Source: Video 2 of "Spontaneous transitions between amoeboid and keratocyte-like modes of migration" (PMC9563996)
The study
The authors film single Dictyostelium discoideum cells crawling on glass and analyse their shape, their F-actin and their mode of movement. Cells of this species are known to move either in an amoeboid way, with pseudopodia, or in a fan-shaped, keratocyte-like way, with a broad smooth outline elongated across the direction of travel. The cells are non-axenic DdB cells with a knockout of axeB, the gene for the RasGAP NF1, which raises Ras activity. They were starved in buffer for some hours before imaging to start development.

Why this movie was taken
It is one of the single-cell recordings used to follow F-actin and cell shape over time. One panel. Green is Lifeact-GFP, a marker for filamentous actin, so brighter green means more F-actin. Laser scanning microscope, 488 nm excitation, 40x or 63x oil objective (which one is not stated for this movie). One frame every 4 s, 1188 s in total; the printed clock reads minutes:seconds although it is labelled "s". Scale bar 10 µm.

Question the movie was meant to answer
How do the F-actin distribution and the outline of a single cell change over time, and does its mode of movement change?

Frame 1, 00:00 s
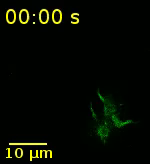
This Dictyostelium cell crawls by assembling actin filaments under its membrane. In other work on this species, active Ras and PI3K signalling at a membrane patch recruits the Scar/WAVE and Arp2/3 machinery, which builds a branched network that pushes the edge outward, while myosin II contracts the rear and flanks. NF1 normally switches Ras off, so its loss should let active patches grow larger or last longer. Small, competing patches would give amoeboid pseudopodia; one patch spread along the whole front would give a smooth, keratocyte-like fan. The recording tests whether a single cell can change between these modes, with Lifeact-GFP reporting where F-actin gathers.

At the start the cell looks amoeboid, with no dominant front. F-actin is concentrated in several narrow projections a few micrometres long that point in different directions, and in patches near their bases, while the cell body between them holds only weak, grainy signal. The outline is ragged and branched, with no continuous actin-rich edge. Some pieces seem detached, probably because a thin optical section misses the dim cytoplasm joining them. One frame cannot show which projections are extending and which are retracting, so the direction of travel, if any, is still unknown.

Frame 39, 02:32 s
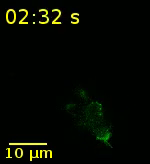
The cell stays amoeboid: several sites of actin assembly compete around its edge, and none holds control for long. F-actin first gathers along one side between two horn-like projections, then splits into separate spikes and spots. After the cell briefly becomes compact, F-actin reappears at three widely spaced tips by about 01:40. Most sites are replaced or fade within tens of seconds, as expected if Ras/PI3K-driven Arp2/3 networks ignite locally and then disassemble, though Lifeact shows only the actin.

Because these protrusions pull in different directions, the cell body shifts only about 4 µm in two and a half minutes. A branched protrusion seen at 02:08 has now become a broader end with the strongest F-actin and a thin, filopodium-like spike, while two lobes on the opposite side are dim. This may be an emerging front or a contracting end; its later movement will tell. Despite the loss of NF1, no single patch has yet spread into a fan-like front.

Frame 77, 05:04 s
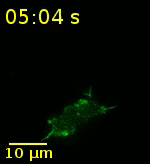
The cell is still amoeboid, but its actin-assembly sites now grow larger before collapsing. The bright end at 02:32 was not a lasting front: its F-actin fades by 02:56 while a lobe on the opposite side lights up, and by 03:24 the cell has drawn in to about 11 µm, with F-actin along one flank.

A new lobe then ignites at one end and by 04:12 has spread into a curved band 5–6 µm wide, the nearest thing yet to a broad front. By 04:40 it has broken down to small patches, and a comparably broad patch with several spikes has formed at the opposite end. That patch too has shrunk by now, leaving the cell stretched to about 17 µm between opposing ends.

Wider patches fit raised Ras activity, but probably local inhibition or competition for actin regulators still ends each one. The thin spikes are probably filopodia, though some could be retraction fibres. With dominance switching ends, the cell has no stable polarity.

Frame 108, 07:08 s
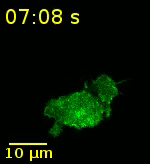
The cell has changed how it organises actin: instead of patches that soon collapse, one now keeps spreading across much of the cell. A first attempt fails. From about 05:40 a rounded patch at one end grows inward to roughly 10 by 6 µm by 06:04, then shrinks to a 3–4 µm remnant in mid-body by 06:12 and vanishes by 06:24. A patch at the opposite end succeeds: about 6 µm across at 06:28, it reaches 10 µm by 06:48 and at least 15 µm now. From 06:44 its outer edge advances near 0.2 µm/s and its border inside the cell at roughly 0.1 µm/s. The failed patch was as large as the successful one at about 06:44, so size alone does not decide which persists.

At 06:48 a sharp border separates the patch from the dim cell body, and F-actin fills its interior as well as its rim. This suggests an actin wave on the substrate-facing membrane, probably driven by self-amplifying Ras/PI3K activity that loss of NF1 leaves poorly restrained. Flattening into the optical section could add to the signal, as the visible cell area grows from about 130 to 200 µm².

The cell is not yet a fan: a second F-actin domain persists at the opposite end beyond a narrow waist, and the outline remains lobed.

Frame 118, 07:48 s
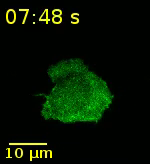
The cell has merged its two F-actin domains into one broad, spread body, but it has not yet chosen a single front. The waist fills in by 07:20, while a 3–4 µm focus of F-actin peaks inside the cell. This focus stays in place and disperses by about 07:40, leaving stronger signal along one flank and the adjoining edge than in the centre. That fits an actin wave spreading outward to the border, probably with disassembly behind it, although a short-lived ventral actin structure, such as a macropinocytic cup, could also explain the focus.

From 07:28 a dim, broad lobe advances about 6 µm in 20 s, near 0.3 µm/s, while the opposite edge draws in only slightly, so the cell is mainly spreading. A dark band now separates this lobe from the main F-actin domain. Another lobe has withdrawn, leaving a thin process whose tip barely moves, probably a retraction fibre. The notched outline shows that the lobe still competes with the bright flank, so this is not yet a fan.

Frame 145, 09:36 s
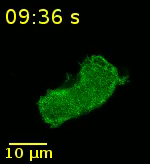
The cell is suppressing its separate lobes and drawing itself into one elongated body, the geometry of a fan, though without yet travelling like one. The broad lobe from 07:48 is gone by 08:08, leaving thin fibres. A new one beside it stretches out on a neck by 08:24, narrows to a thin process by 08:40 and is absorbed by 09:00. The outline then lengthens, and the cell is now about 23 µm long and 7–10 µm wide.

F-actin is nearly even across the body from 08:08, with a thin, interrupted rim, as expected if the earlier wave has spread under most of the cell, although Lifeact's unbound pool adds background.

Between 09:20 and 09:36 F-actin clears from the middle of one long side. Its boundary retreats by 2–3 µm, leaving dim cytoplasm and threads at a cell margin that hardly moves. This is therefore more probably a local shutdown of the actin-assembly state than a contracting rear, although that margin could be lifting from the optical section. The smooth convex side is still too, so neither long side is yet working as a front or a rear.

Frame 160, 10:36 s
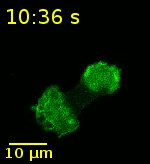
The cell is splitting its actin machinery into two competing fronts at opposite ends instead of settling into a single fan. In the middle, F-actin clears inward from both flanks, at about 0.1 µm/s and then faster, so the actin-rich strip narrows to 3–4 µm by 10:08 and is gone by 10:16. Dim cytoplasm still spans about 8 µm there at 10:16 and 6 µm by 10:36, between two rounded domains about 5 µm apart. This bridge is nearly as bright as the amoeboid cell body was, so it is probably ordinary cortex and cytoplasm without the wave, although part could have lifted out of focus. In other work, cortex outside such waves carries myosin II and cortexillin instead of Arp2/3 (PMC2907310).

The convex side has not become a leading edge. Instead lobes push out at both ends, stretching the cell from about 25 to 30 µm by 10:12, then retract, returning it to 26 µm by 10:36. Opposing pull thus accompanies the break and may help it, but clearing had begun before the ends stretched. The domain centres then stay about 15 µm apart, so the halves have not crawled away from each other.

In other work, opposing wave-driven fronts can tear Dictyostelium apart (cytofission). No F-actin ring marks the waist, which argues against ordinary cytokinesis, but nuclei are unseen. The bridge suggests the halves remain connected and could rejoin.

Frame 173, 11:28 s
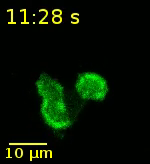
The cell is drawing its two halves back together instead of tearing in two. Their centres close from about 15 to 11 µm and the dim bridge persists and shortens, which supports a continuous cell and argues against completed cytofission.

Each half first tries a new direction. One extends a dim lobe sideways, across the bridge axis, stretching to about 17 µm by 11:04 while its outer flank withdraws and leaves fibres. The other pushes out a small lobe that thins to a curved rim by 11:12, is absorbed, and leaves the half nearly round.

By 11:28 F-actin forms bright arcs along margins facing away from the bridge, but these margins have moved inward by 2–3 µm, fastest in the last seconds. The arcs therefore probably mark contracting cortex, perhaps with myosin II, although a wave reaching a border could look similar. This weakens my earlier picture of two opposing fronts. An F-actin focus beside the bridge may be new assembly. No fan has formed.

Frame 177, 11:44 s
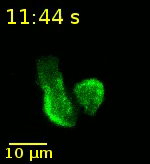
Each half of the cell is now polarising for itself, with a dim lobe pushing out on one side and an F-actin arc drawing in on the other. The elongated half advances a blunt lobe about 6 µm wide away from its arc by some 4–5 µm, near 0.3 µm/s. The rounder half starts later, from about 11:36, sending out a smaller lobe of about 4 µm while its opposite margin withdraws 1–2 µm.

This pairing strengthens my reading of the arcs as contracting cortex, probably with myosin II, although Lifeact cannot show myosin. The lobes' weak signal suggests sparse actin or thin cytoplasm; pressure may help inflate them.

The lobes point in roughly opposite directions, so there is still no shared front and no fan. Even so, the halves' centres close from about 11 to 9 µm as the elongated half widens into the faint bridge, which favours rejoining. The F-actin focus there disperses by 11:36, so it was transient.

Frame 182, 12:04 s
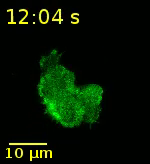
The cell is rejoining its halves into one broad body, reversing the near-tear. F-actin-containing cytoplasm fills the old bridge by 11:52, and the contact then widens until the halves meet along nearly their whole facing length. A faint F-actin seam persists along part of the junction, so that part may still be two margins pressed together; Lifeact does not show the membrane.

The elongated half's lobe advances another 2–3 µm, then thins into a spiky remnant by 12:04 as the body beside it swells by 2–3 µm. Probably the new spreading took over its cytoplasm and actin regulators. The rounder half's lobe gains about 2 µm.

Both F-actin arcs shrink and fade, leaving a patch along the outer flank and more even signal elsewhere. That flank now barely moves, so any contraction there has probably eased. The body spans about 17 µm, but its notch and lack of a shared front mean it is still not a fan.

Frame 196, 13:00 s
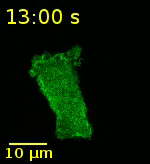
The cell completes its rejoining and stretches into one strap-like body, but it is protruding from the two ends rather than along a single long side. The notch opens out by 12:24, and the last F-actin line near the junction is gone by 12:32, supporting one continuous cell rather than two pressed together.

Dim lobes push out at both ends, one extending 4–5 µm by 12:32, while the rounder half's outer side withdraws about 5 µm. The flanks then stay straight and nearly still, with only a thin, patchy F-actin rim. Cortical tension probably holds them, perhaps through myosin II.

From 12:40 to 12:52 the narrow end stops advancing and broadens from about 5 to 9 µm. F-actin gathers in curled ridges at the opposite end, probably ruffles or small cups, while remaining even across the body, as a spread wave or flattened cytoplasm would look.

At about 23 by 9 µm the cell has fan-like proportions, but the similar shape at 09:36 broke up, and neither flank is yet leading.

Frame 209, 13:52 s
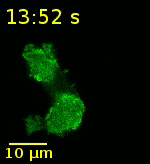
The cell loses its strap shape by clearing F-actin from its middle, and it again forms two rounded actin domains instead of a fan. By 13:28 one flank becomes concave as a dim lobe pushes sideways from the nearby end, reaching about 5 µm by 13:36. The break, however, begins on the opposite, convex flank: F-actin fades there from about 13:32, leaving a strip 3–5 µm wide along the concave side at 13:44–13:48 that is almost gone by 13:52.

The main clearing boundary crosses about 5 µm in 20 s, near 0.25 µm/s, and meets a slower retreat, about 0.1 µm/s, from the concave side. Dim cytoplasm several micrometres wide and specks along the old margin remain, and the ends stay about 25 µm apart. This favours local collapse of the actin-assembly state over a constricting ring or halves pulling apart, although cytoplasm lifting from the optical section could contribute.

The side lobe is now ragged on a faint neck, probably failing. A second split about three and a half minutes after the first suggests this cell's wide wave state is unstable, but two events cannot establish a rhythm.

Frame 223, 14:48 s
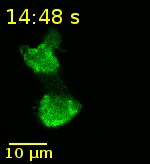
The cell stays divided into two F-actin domains, each remodelling on its own, but late in the interval both start shifting the same way along their shared axis. Their centres remain about 14 µm apart, and the dim bridge, several micrometres wide, swings with them, so the halves are probably still joined by cytoplasm in which F-actin has not reassembled.

The half with the side lobe loses it by 14:12, as expected. A neighbouring lobe with an F-actin rim replaces it, then shrivels to a spiky remnant by 14:28. This half meanwhile spreads into a crescent about 15 by 8 µm, fan-like in outline, but does not travel and shortens to about 12 µm by 14:48. F-actin brightens along its outer margin as that edge draws in about 1 µm, again suggesting contracting cortex.

The other half forms transient ridges, perhaps small cups. Its bridge-facing margin retreats only about 1 µm from 14:28, and from 14:40 it extends a dim lobe away from the bridge at about 0.3 µm/s. This could be an emerging front–rear axis, but the movement is still too small and brief to tell.

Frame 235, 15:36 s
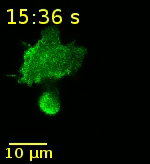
The cell is resolving its split unequally: one half spreads as the other shrinks into a compact, probably contracting rear. The dim lobe I considered a possible front at 14:48 is a ragged remnant by 14:56, so that axis was transient. From 15:04 its half widens from about 10 to 18 µm, with edges advancing in several directions, including toward the bridge. Its fairly even interior F-actin fits a renewed spreading wave.

The other half rounds up with an F-actin rim by 14:56, then concentrates F-actin along its outer margin. That margin moves about 3 µm toward the bridge, mostly after 15:04, supporting contracting cortex, probably with myosin II. A small side lobe peaks at 15:20 and is absorbed, leaving a body about 6 µm across.

Contraction probably drives cytoplasm through the persistent, shortened bridge, although flattening of one half and rounding of the other could contribute. A new lobe points away from the bridge, but the spiky outline is not yet a fan.

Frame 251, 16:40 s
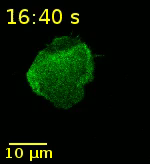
The cell ends its split by withdrawing the compact half, then spreads as one broad, smoother body. That half shrinks from about 5.5 to 4 µm by 15:48 and is gone by 15:56 without leaving a fragment. It was most probably absorbed, with contraction emptying it through the bridge, although its last part could have lifted out of the optical section.

Two lobes on the large half stretch onto necks by 15:56. One shrivels to a fibre; the other merges into a wider advance by 16:20. F-actin lines the former bridge side at 16:08, but a dim lobe then breaks through it and advances about 6 µm by 16:40, near 0.2 µm/s. My "rear" was therefore only a temporary one.

After 16:28 the opposite margin retreats about 3 µm and an F-actin band appears inside it, perhaps a wave boundary or contracting cortex. This is the first whole-cell front–rear pairing after the split, but the body, about 18 by 19 µm and notched, is not yet a fan.

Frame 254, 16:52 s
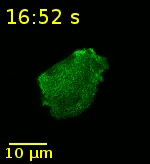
The cell now moves as a unit, with a broad front and rear across its long axis: the nearest it has come to fan-like migration. Its centre travels about 4 µm in 12 s, near 0.33 µm/s, turning until it moves almost at right angles to the long axis. The former bridge-side lobe advances about 3 µm and widens as the notch beside it fills, making much of the front one shallow curve. The opposite margin retreats about 5 µm and straightens, so the cell becomes about 20 µm across and 15 µm along its travel.

F-actin stays fairly even across the interior, as a wave spread under most of the cell would look, with weak streaks near the front that may mark where it reaches the edge. The band inside the rear blends into the interior as the margin closes on it, favouring a wave boundary over contracting cortex. Bright patches remain at the rear corners, where myosin II could help retraction.

A ragged lobe grows at one end, so competing protrusion is not abolished; only continued travel would establish a stable fan.

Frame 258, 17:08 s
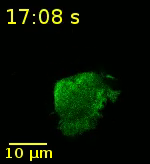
The cell keeps travelling as one unit with its long side forward until about 17:00, then narrows, so migration continues while the fan shape fades. The leading edge advances about 5 µm in 16 s, near 0.3 µm/s, and the cell centre moves 5–6 µm, with the path turning away from the side where lobes keep failing. The upper rear corner lags, then retreats about 3 µm in the last 4 s, suggesting that adhesions release there.

The ragged lobe at one end narrows to a neck by 17:00 and leaves only a fibre by 17:08. A second lobe with curled F-actin, possibly a ruffle or small cup, appears on the same flank at 17:00 and is already shrivelling. F-actin instead strengthens along the opposite flank as it draws in, probably contracting cortex, though the wave reaching that border could look similar.

The body is still about 20 µm across and 15 µm along its travel at 17:00, but is down to about 16–17 by 15 µm at 17:08, behind a blunt, dim front that is narrower than the rear: polarised, but no longer keratocyte-like.

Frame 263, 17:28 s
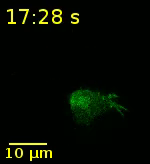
The cell's single front fails, and its broad F-actin state collapses into one small domain, so whole-cell migration stops. The leading edge stalls from 17:08, pales and narrows to a point carrying a small F-actin remnant, then snaps back about 2–3 µm after 17:24. The rear keeps drawing in, by 4–5 µm and mostly between 17:16 and 17:24, so the cell shortens instead of travelling.

F-actin clears first from the front, leaving a sharp border, then from the side facing the failed lobe. The remaining domain shrinks to about 5 µm, probably as Ras/PI3K-driven assembly shuts off, although cell rounding out of the optical section could dim the rest.

The flank arc noted at 17:08 retreats about 4 µm, supporting contracting cortex, but moves fastest after its F-actin has faded, so the two are not tightly matched. The side lobe shrivels into branched spikes whose tips reach 1–2 µm farther, perhaps filopodia rather than only retraction fibres. The brief polarity was transient.

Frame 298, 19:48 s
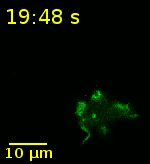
The cell has returned to amoeboid behaviour, with several small sites of actin assembly again competing around its edge. The single F-actin domain of 17:28 is gone by 17:36, replaced by spikes and small patches. A patch about 5 µm wide at 18:16 is gone by 18:24. New patches then light up at opposing ends; one spans about 7 µm at 19:24, yet by 19:48 F-actin sits in separate 2–4 µm lobes around a dim body. The bent, thin process may be a retraction fibre or a filopodium.

The cell centre shifts only about 3 µm in 140 s, less than a tenth of its speed around 16:52, as expected when protrusions oppose each other. Its visible area is back to about 60–120 µm², against about 250 µm² in the wave state. Patches still ignite brightly, so the actin machinery is active; what has probably been lost is the spread of Ras/PI3K activity beyond each patch.

The cell thus made a reversible excursion without settling into a new mode: amoeboid, then about 11 min of broad, unstable F-actin waves with brief fan-like travel, then amoeboid again. NF1 loss alone therefore does not fix the mode; probably this cell sits near a threshold between the two states.

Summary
A Dictyostelium cell crawls by assembling F-actin under its membrane, probably where Ras/PI3K signalling is active, while its cortex contracts elsewhere. For the first six minutes this cell was amoeboid: small F-actin patches and spikes ignited around its edge and collapsed within tens of seconds, with little net movement. One larger patch invaded the body at about 05:52–06:04 but died. From about 06:28 a second patch kept spreading, reaching at least 15 µm by 07:08 and nearly the whole body by 08:08, probably as an actin wave on the substrate-facing membrane; the visible cell area rose from about 80 to 250 µm². The wide state was unstable. F-actin cleared from the middle by 10:16 and again at 13:32–13:56, leaving two domains. The first pair rejoined by 12:32; after the second split, one half shrank and was apparently absorbed by 15:56. The cell then moved as one unit at about 0.3 µm/s between 16:40 and 17:08. By 17:36 the F-actin domain had collapsed, and the cell stayed amoeboid to the end.

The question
F-actin shifted from small, separate edge patches to a broad domain filling most of the body, then back. The outline followed, from ragged and branched (00:00) to broad and smoother (09:36, 12:04, 16:40), then ragged again (19:48). The movie answers this part clearly. On mode, the cell left and re-entered the amoeboid state through about 11 minutes of broad waves, but the wave never settled into a stable fan: travel at nearly right angles to the long axis lasted only about 20 s (16:44–17:04). In another recording of this strain, a fan kept such travel for over two minutes at about 0.13 µm/s. A fan-like outline alone, as at 09:36, did not mean fan-like movement. One Lifeact recording cannot show what triggers the change or test the role of NF1.

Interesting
1. The cell split its F-actin twice without visibly dividing. Both times F-actin cleared from the flanks inward while dim cytoplasm remained, so the wave state may collapse locally and leave ordinary cortex between the halves, a near-cytofission that reverses. I am sure of the two splits and moderately sure of continuity. Membrane and nuclear markers, with myosin II, would test this.

2. The clearing boundary moved at about 0.25 µm/s in the second split and about 0.1 µm/s at first in the first, similar to the 0.1–0.2 µm/s at which the first lasting patch spread. Growth and shutdown may both be moving borders between two cortical states, as proposed in a bistable model of this cortex (PMC2907310). These are single events, and lifting from the optical section could contribute, so my confidence is low to moderate. TIRF imaging with Ras and PIP3 reporters would show whether signalling stops first.

3. Dim lobes advanced at 0.2–0.3 µm/s beyond bright F-actin, sometimes opposite a retracting arc, as at 11:44. Contraction may partly inflate them, or they may be thin, sparse-actin protrusions. I am sure of the lobes and unsure of the mechanism. A membrane dye with Arp2/3 inhibition or myosin II-null cells would discriminate.

